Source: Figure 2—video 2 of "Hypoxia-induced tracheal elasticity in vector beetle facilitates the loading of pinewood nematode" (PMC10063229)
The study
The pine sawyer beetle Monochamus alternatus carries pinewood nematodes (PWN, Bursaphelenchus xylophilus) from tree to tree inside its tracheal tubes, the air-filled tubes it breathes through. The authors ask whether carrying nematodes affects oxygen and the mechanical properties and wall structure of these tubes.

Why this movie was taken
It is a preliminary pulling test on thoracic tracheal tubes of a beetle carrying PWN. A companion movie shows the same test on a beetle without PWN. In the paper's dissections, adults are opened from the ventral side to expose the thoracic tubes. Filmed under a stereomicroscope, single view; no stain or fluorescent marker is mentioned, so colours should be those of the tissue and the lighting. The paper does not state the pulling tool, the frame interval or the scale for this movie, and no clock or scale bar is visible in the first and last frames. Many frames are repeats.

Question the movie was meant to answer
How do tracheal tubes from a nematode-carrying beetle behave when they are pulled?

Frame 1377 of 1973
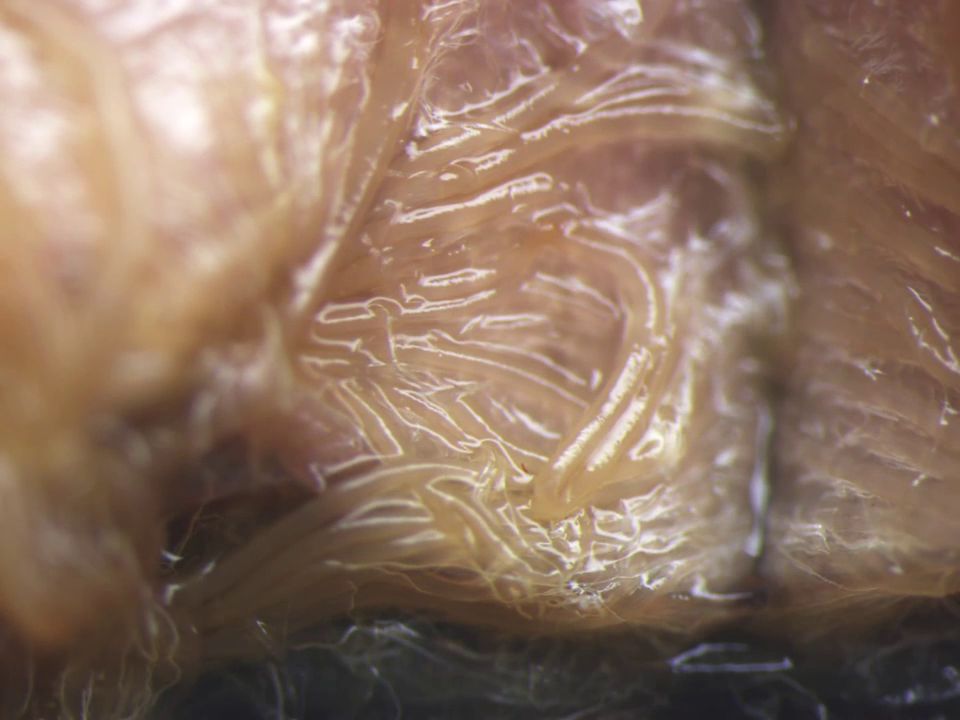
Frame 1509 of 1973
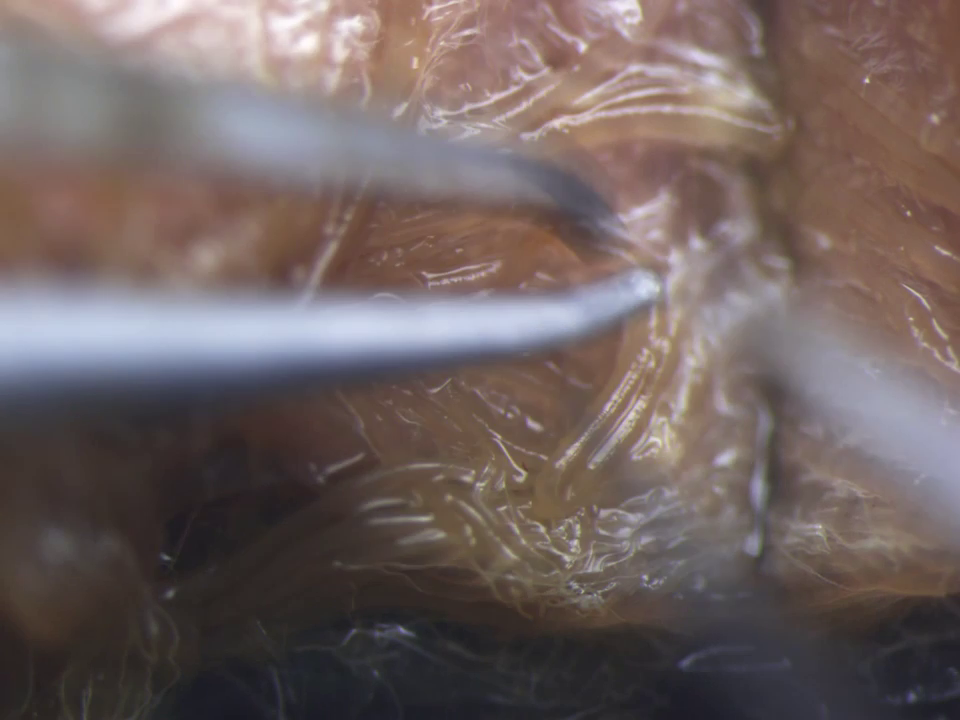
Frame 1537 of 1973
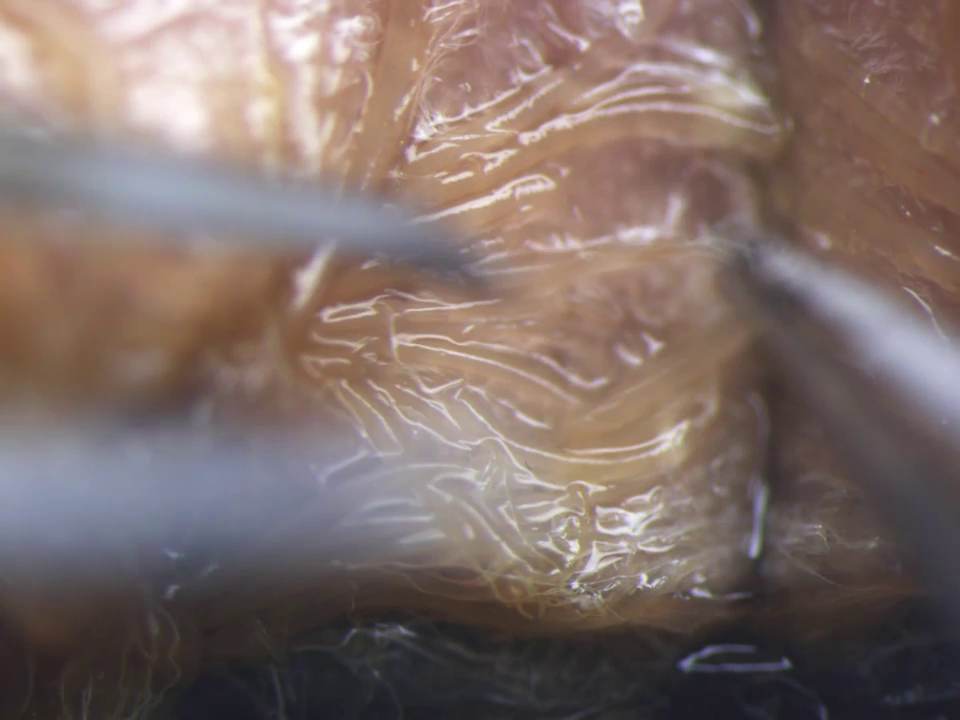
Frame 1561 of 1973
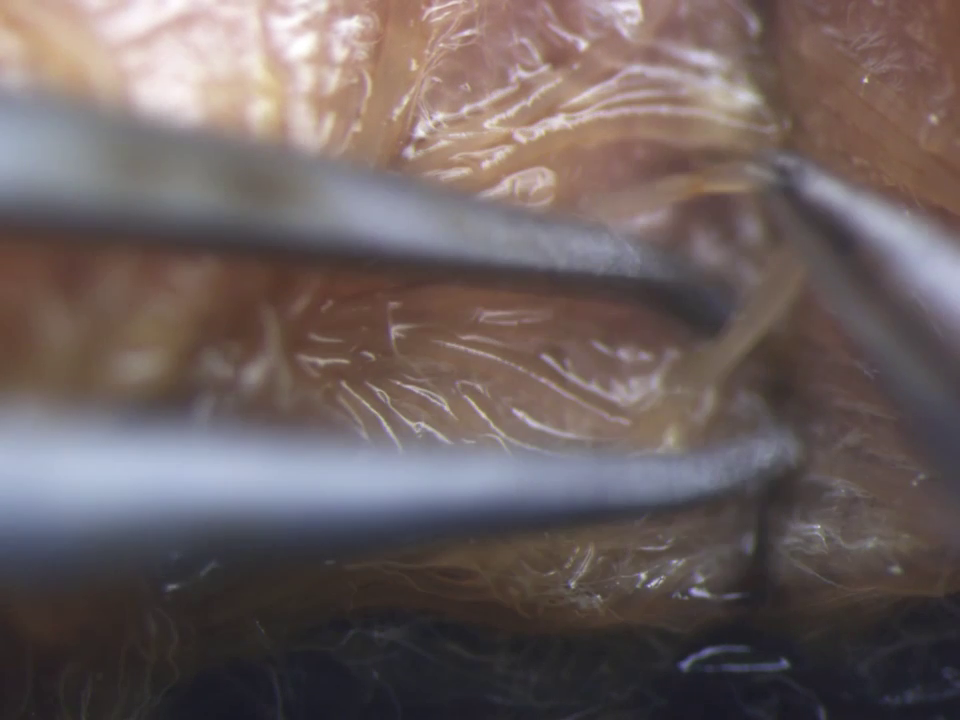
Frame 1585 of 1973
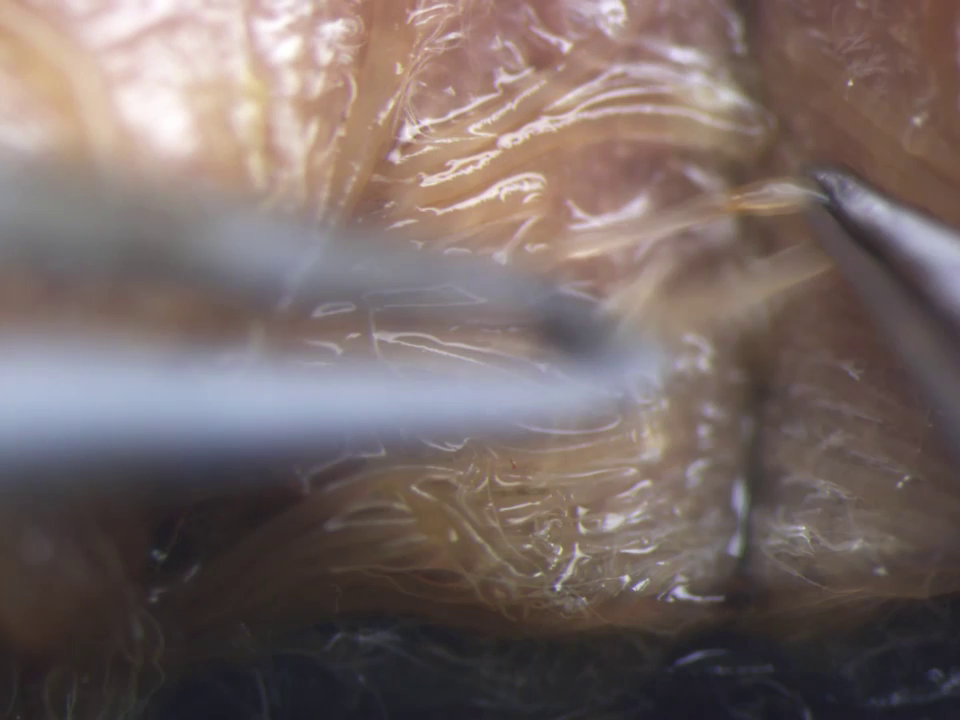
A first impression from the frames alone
A marked point on one tube moves to almost twice its distance from the root, then comes only part of the way back. Seen: the pigmented spot lies about 1.9 times as far from the lateral root at full pull (1605) as when the band lay folded (1377), and about 1.4 times as far when the tube later lies draped without a visible break. The contact sheets show the root-to-midline distance staying nearly constant, so stretching of the thorax does not explain it. A spot on the tube is also unaffected by slip at the forceps. Inference: large wall extension with partial, possibly incomplete, recovery. Known: taenidia let tracheae lengthen. Slack hidden in the fan, peeling from neighbours and tilt out of the focal plane could account for part of it.

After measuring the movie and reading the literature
Marked tube slides outward, but stretch is unproven
In one pull of one beetle breathing tube, an orange mark moves to about 1.9 times its starting distance from the tube's root, but the tube between mark and forceps lengthens much less, the surrounding fan of tubes is rearranged, and a second instrument handles the tube before it is laid down, so the film cannot show how much the wall stretched or recovered.

What is missing comes first. No second wall mark on the root side of the spot could be followed, no force was recorded, and the tube is never left to relax undisturbed. Slack and strain cannot be separated here. All counts are one spot, one tube, one main pull.

Carrier beetles' tracheae are reported to be rubber-like, and this was a preliminary pulling test. The first reader proposed that an orange spot on one tube works as a strain marker: nearly double its distance from the root at full pull, then only partly returned.

The outward half is real. The spot is distinct in colour maps and, with the root registered, moves from 277 px at 1377 to 522 px at 1605, a ratio of 1.89. Drift is 14-17 px.

Calling this all wall stretch does not follow. The length between spot and forceps stays at 76-92 px in 11 of 11 frames, 86 at both ends, while root-to-spot grows 1.77-fold. Counted from 1537 it does rise, 1.13-1.21-fold against 1.34-1.38, so some strain on both sides is possible. A softer proximal part, slip, or tube supplied by the fan could explain the difference. Root-registered crops show the fan rearranged, with a gap beside the pulled line. The tube had also been pulled and folded before 1377.

The return half fails as a measurement. A second instrument works on the distal limb, holds the tube at or near the spot, drags it sideways, and the tube is laid elsewhere. The 1.4 value is at 1761-1765, when the right forceps still overlie or hold the distal tube. In the draped state the straight distance is 0.65, and only a partly guessed curved path exceeds 1.

Some true stretch is likely. In 2 of 2 two-tool holds the held length grows, 1.39-fold and 1.18-fold, although slack and slip could inflate both. One nematode-free trunk also lengthens about 1.45-fold, then snaps and shortens, so lengthening with recoil is not unique to this carrier. Different tubes and unknown forces prevent a comparison.

The paper (PMC10063229) already states that carrier tubes become longer and narrower before breakage, and shows an early pull and lower modulus in tests to twice rest length. I found no recovery data.

Verdict: displacement confirmed; partial recovery not demonstrated; extensibility is the paper's own result. Inference: mixed slack release and stretch, about 65%.

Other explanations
1. Mostly wall extension with incomplete recovery (first reader): about 25%. For: free tube straight and taut at 1593-1605; 2 of 2 two-tool lengthenings; spot-grip growth after 1537; softer walls with heavy loading in the paper. Against: spot-grip grows much less than spot-root, rearranged fan, 1377 not a rest length, tool on the spot, later state re-posed. The incomplete-recovery half is untested.
2. Almost only slack or peeling: about 10%. For: spot-grip and fan evidence. Against: two-tool lengthening and the long taut free segment.
3. Forceps slip: could hide distal strain in the spot-grip measure, or mimic extension in the two-tool measure. Not excluded.
4. Tilt and lifting: forceps go in and out of focus. Foreshortening alone would not lengthen a fixed straight tube, but tilt can corrupt every ratio; between 1193 and 1201 spot-grip falls from about 330 to 260 px by eye as the tip lifts.
5. Stage drift or thorax stretch: rejected.

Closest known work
PMC10063229 (opened, the source; nearest known): same movie; longer tubes before breakage, lower modulus, tests up to twice rest length. A near two-fold extension lies within its tested range. Left as new: only the marked-point displacement in 1 pull; the recovery claim is not supported.
PMC10597583 (opened at passages): Drosophila tracheal growth balanced by an elastic apical matrix; development, not pulling.
PMC10052349 (opened at passages): adult versus larval Drosophila tracheal transcriptomes; no pulling test in the passages read.
PMC5007674 (abstract only): cricket air sacs shrink anisotropically in vivo; no pulling.
Webster et al. 2011 (cockroach tracheae) is cited by the source but was not found in my searches and not read.

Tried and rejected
First thought the left instrument was scissors and the draped tube an excised piece: it is seen holding the tube at 1657 and 1717-1737 and the draped tube emerges from the fan near (365,270) at 1809, so excision is not shown, though the distal limb is clearly free. Width narrowing as a strain test: confounded by background highlights and focus. Template tracking of fan patches as second marks: works in still frames (1285) but fails during the pull. Same-mark measure in the control: no spot found. An earlier draft said the mark-to-forceps length does not lengthen; narrowed, because it rises 1.13-1.21-fold after 1537.

